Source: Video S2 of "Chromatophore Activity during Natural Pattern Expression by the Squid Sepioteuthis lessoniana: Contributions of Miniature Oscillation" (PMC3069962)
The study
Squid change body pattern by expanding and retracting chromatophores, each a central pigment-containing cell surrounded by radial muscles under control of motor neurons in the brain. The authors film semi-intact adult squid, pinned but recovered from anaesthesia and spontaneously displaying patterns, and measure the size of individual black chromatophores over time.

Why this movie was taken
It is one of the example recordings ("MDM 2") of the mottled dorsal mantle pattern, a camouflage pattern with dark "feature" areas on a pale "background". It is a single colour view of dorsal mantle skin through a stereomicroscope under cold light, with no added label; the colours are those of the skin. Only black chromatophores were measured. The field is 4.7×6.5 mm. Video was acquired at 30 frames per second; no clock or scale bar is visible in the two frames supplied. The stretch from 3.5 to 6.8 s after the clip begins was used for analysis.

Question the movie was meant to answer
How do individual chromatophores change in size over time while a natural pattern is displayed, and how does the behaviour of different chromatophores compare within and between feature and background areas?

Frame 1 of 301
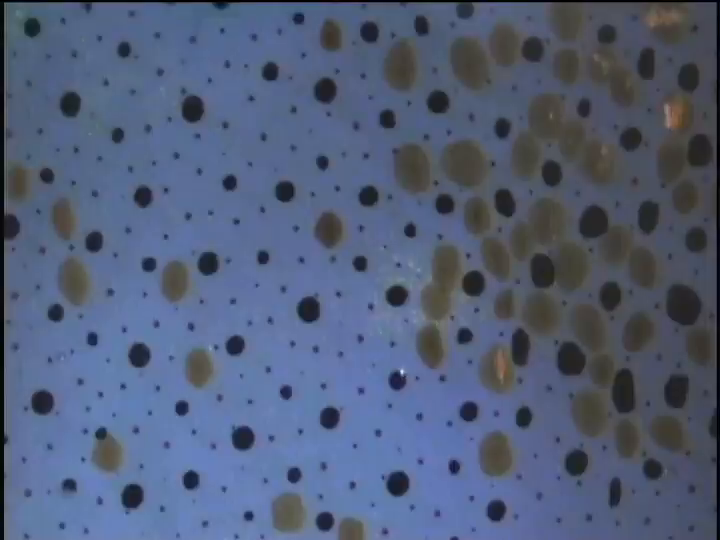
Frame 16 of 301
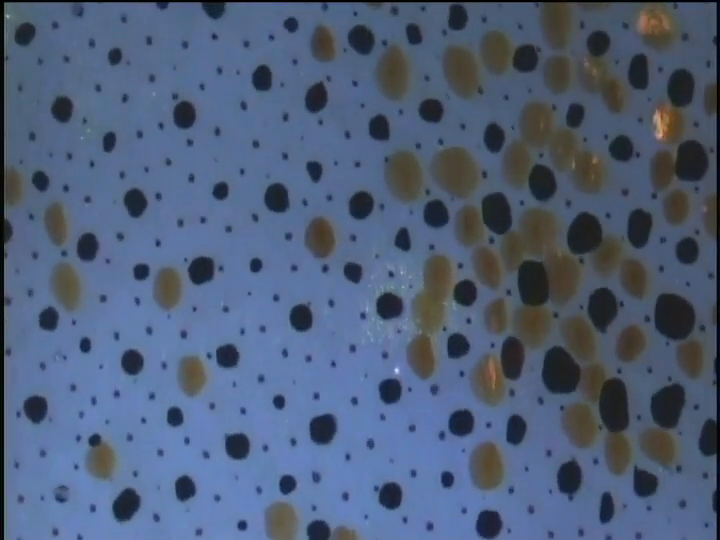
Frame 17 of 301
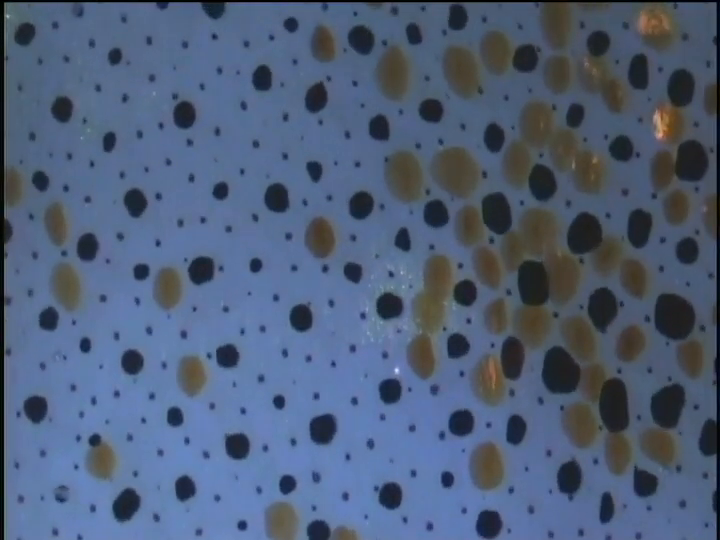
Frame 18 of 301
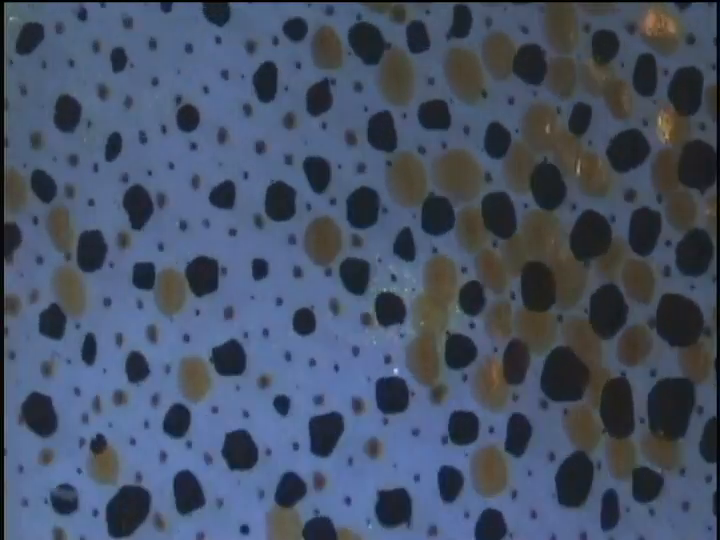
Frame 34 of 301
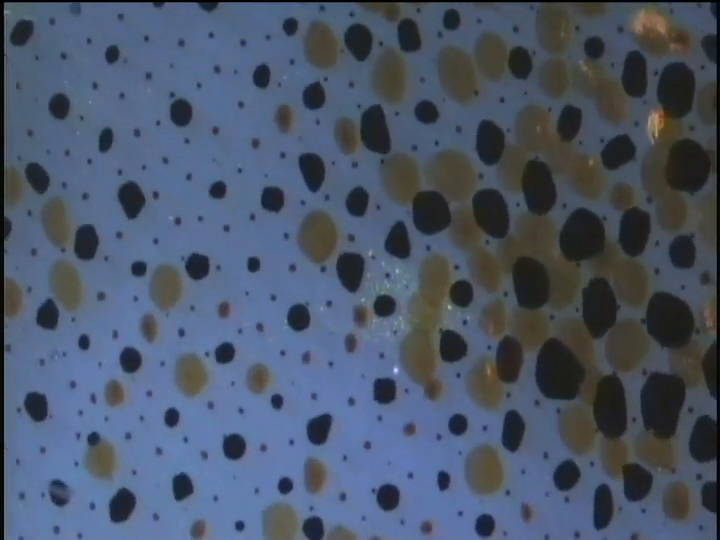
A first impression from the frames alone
Light-cell closing and opening may follow a slow skin movement of about 4 s. The notes treat skin drift as a nuisance. In the fixed close-up window, however, the whole sheet moves back and forth. Its displacement is greatest near frames 26, 143 and 281 and least near 90-112 and 214, so the cycle is roughly 4-4.6 s (read by eye from the sheets). Light cells seem to follow it. They narrow as the displacement starts to rise (frames 120-134 and 248, perhaps weakly at 9-16). They widen or newly open near its extreme (26-43, 146-154, 274-282). The two broadest black volleys (18 and 280) also fall near that extreme, though a selective one near 137-146 does too. Inference: ventilation or mantle-muscle activity may share central timing with the light-cell motor pool, or may mechanically load the skin. Only two to three cycles are visible, so coincidence is possible.

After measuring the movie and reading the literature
Slow skin movement does not time pale cells
The squid's skin really does slide slowly back and forth about every four seconds in this clip, but the eleven pale pigment cells we could follow do not keep time with it, and in the sister clip of the same skin seven of seven shrank together with no such slow movement.

The test the claim most needed came out against it: pale-cell size does not follow the slow skin movement. A longer clip or a ventilation trace, the decisive tests, do not exist here.

The slide itself is real. Registration on the tiny closed dots gives about 0.38 mm of movement with three peaks, near frames 20-31, 145 and 282, so 3.9-4.6 s per cycle. A quicker wave of about 1 Hz, perhaps ventilation, rides on it.

I measured eleven pale cells in skin coordinates, with movement and overall stretch removed. Their mean area is unrelated to displacement after the opening pattern change (r=0.11, p=0.83), at any of five colour thresholds, and the sign reverses between cycles. Small brown cells newly opened at two of three peaks; at the middle peak none did. The two peaks with openings are the two with a broad volley of black cells. The black-cell correlation falls from 0.47 to 0.04 without the volley at 280.

What survives is the narrowing. All eleven pale cells shrank between frames 130 and 136 (median 13%) and between 242 and 248 (23%), while 24 and 20 of 48 black cells shrank, about half, as expected if the group did not change. At frame 134, midway through the first, 37 of 48 black cells were slightly smaller (3%), so that event is less purely pale. Several smaller dips are shared by both colours. Raw crops and steady sharpness speak against defocus. Both events fall on a rise of the sheet, which chance would give about once in eight.

The sister clip S1 shows the same skin without a slow cycle (2 px against 29 px). There seven of seven measurable pale cells narrowed by a median of 13% at 140-146, while 23 of 50 black cells did (crops), and a broad volley came at 17-18 without a slow upswing. The quick wave was still moving the sheet, and coupling to that wave is only weakly tested. The free squid shows only a quick rhythm.

Limits: two to three cycles, one patch of skin, eleven pale cells; coupling below about 10-15% would be missed.

The paper measured black cells only and differentiated away slow change; none of its figures tests this. Colour-specific innervation, inferred in cuttlefish (PMC13345625), could explain pale cells relaxing together, but the neural cause is untested here. I judge the coupling a coincidence of few cycles.

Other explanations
1. Central coupling of light-cell drive to slow mantle movement: about 8%. For: 2/2 largest narrowings on rises; open-cell count r=0.40. Against: area r=0.11, sign reversal, 0 openings at the middle peak, S1 narrowing without slow upswing.

2. Mechanical loading: about 3%. For: strain broadly shares the cycle. Against: skin area changes of at most 1% accompany -23%, with opposite sign at 242-248; 20 quiet black cells vs displacement r=0.11.

3. Focus or segmentation making the narrowings: about 3%. For: sharpness varies with the fast wave. Against: sharpness 1.05->1.03 (242-248), 1.07->1.06 (130-136), S1 slightly rising; seen in raw crops; S1 event holds at five thresholds.

4. Locking to the ~1 Hz wave: about 6%. For: sideways position rises during two of the three narrowings (S2 242-248, -5.8->-0.4 px; S1 140-146). Against: not at 130-136 (0.5->-1.0); downstroke-triggered p=0.15 (S2), 0.57 (S1); only 7 and 6 events, so weakly tested.

5. A startle or pattern onset drives both movement and volleys at 18 and 280: about 35% for those two events alone, as a possible contributor. S1 has a volley without a slow upswing (1 of 3 volleys).

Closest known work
Nearest: PMC3069962 (source, opened): black-cell synchrony in this very clip. Differs: no light cells, no skin movement.

PMC13345625 (opened at passages): individual motor neurons innervate chromatophores of one colour; independent control of yellow chromatophores in Sepia. Would fit light cells dropping together; different species, no slow skin cycle in the passages read.

PMC12303566 (CHROMAS, opened at passages): breathing, drift and mantle contraction are removed as deformation; no coupling test in the passages read.

PMC10322717 (opened at passages): breathing removed by registration. PMC5474490 (opened): no match for ventilation, respiration or breathing. PMC8250766: abstract opening only.

Six searches found no test of light-cell size against mantle movement. Left as new: nothing for the coupling; only a descriptive note that light cells narrowed together in three events on one patch of skin.

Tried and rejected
Slow and band-passed cross-correlation with dx, dy, vertical and area strain. Black/area-strain association (smoothed r=0.87) rejected: unsmoothed 0.53 falls to 0.09 for 61-265, so it rests on one volley. Smoothed light vs dx r=-0.59 (p=0.08) rejected as one of many comparisons on shared drift. Best lags near 27 frames not used: with two cycles any lag can be fitted. Open-brown-cell count vs displacement r=0.40 (S2) rejected: -0.28 before frame 266; r=0.43 in S1, where movement is mainly a one-way drift, so it shows only shared decline. Ventilation-triggered averages negative but weak. My first wording, that S1 skin 'stood still' at 140-146, was too strong and is withdrawn: the fast wave continues. Registration loses dots at volleys (n about 165) without failing.

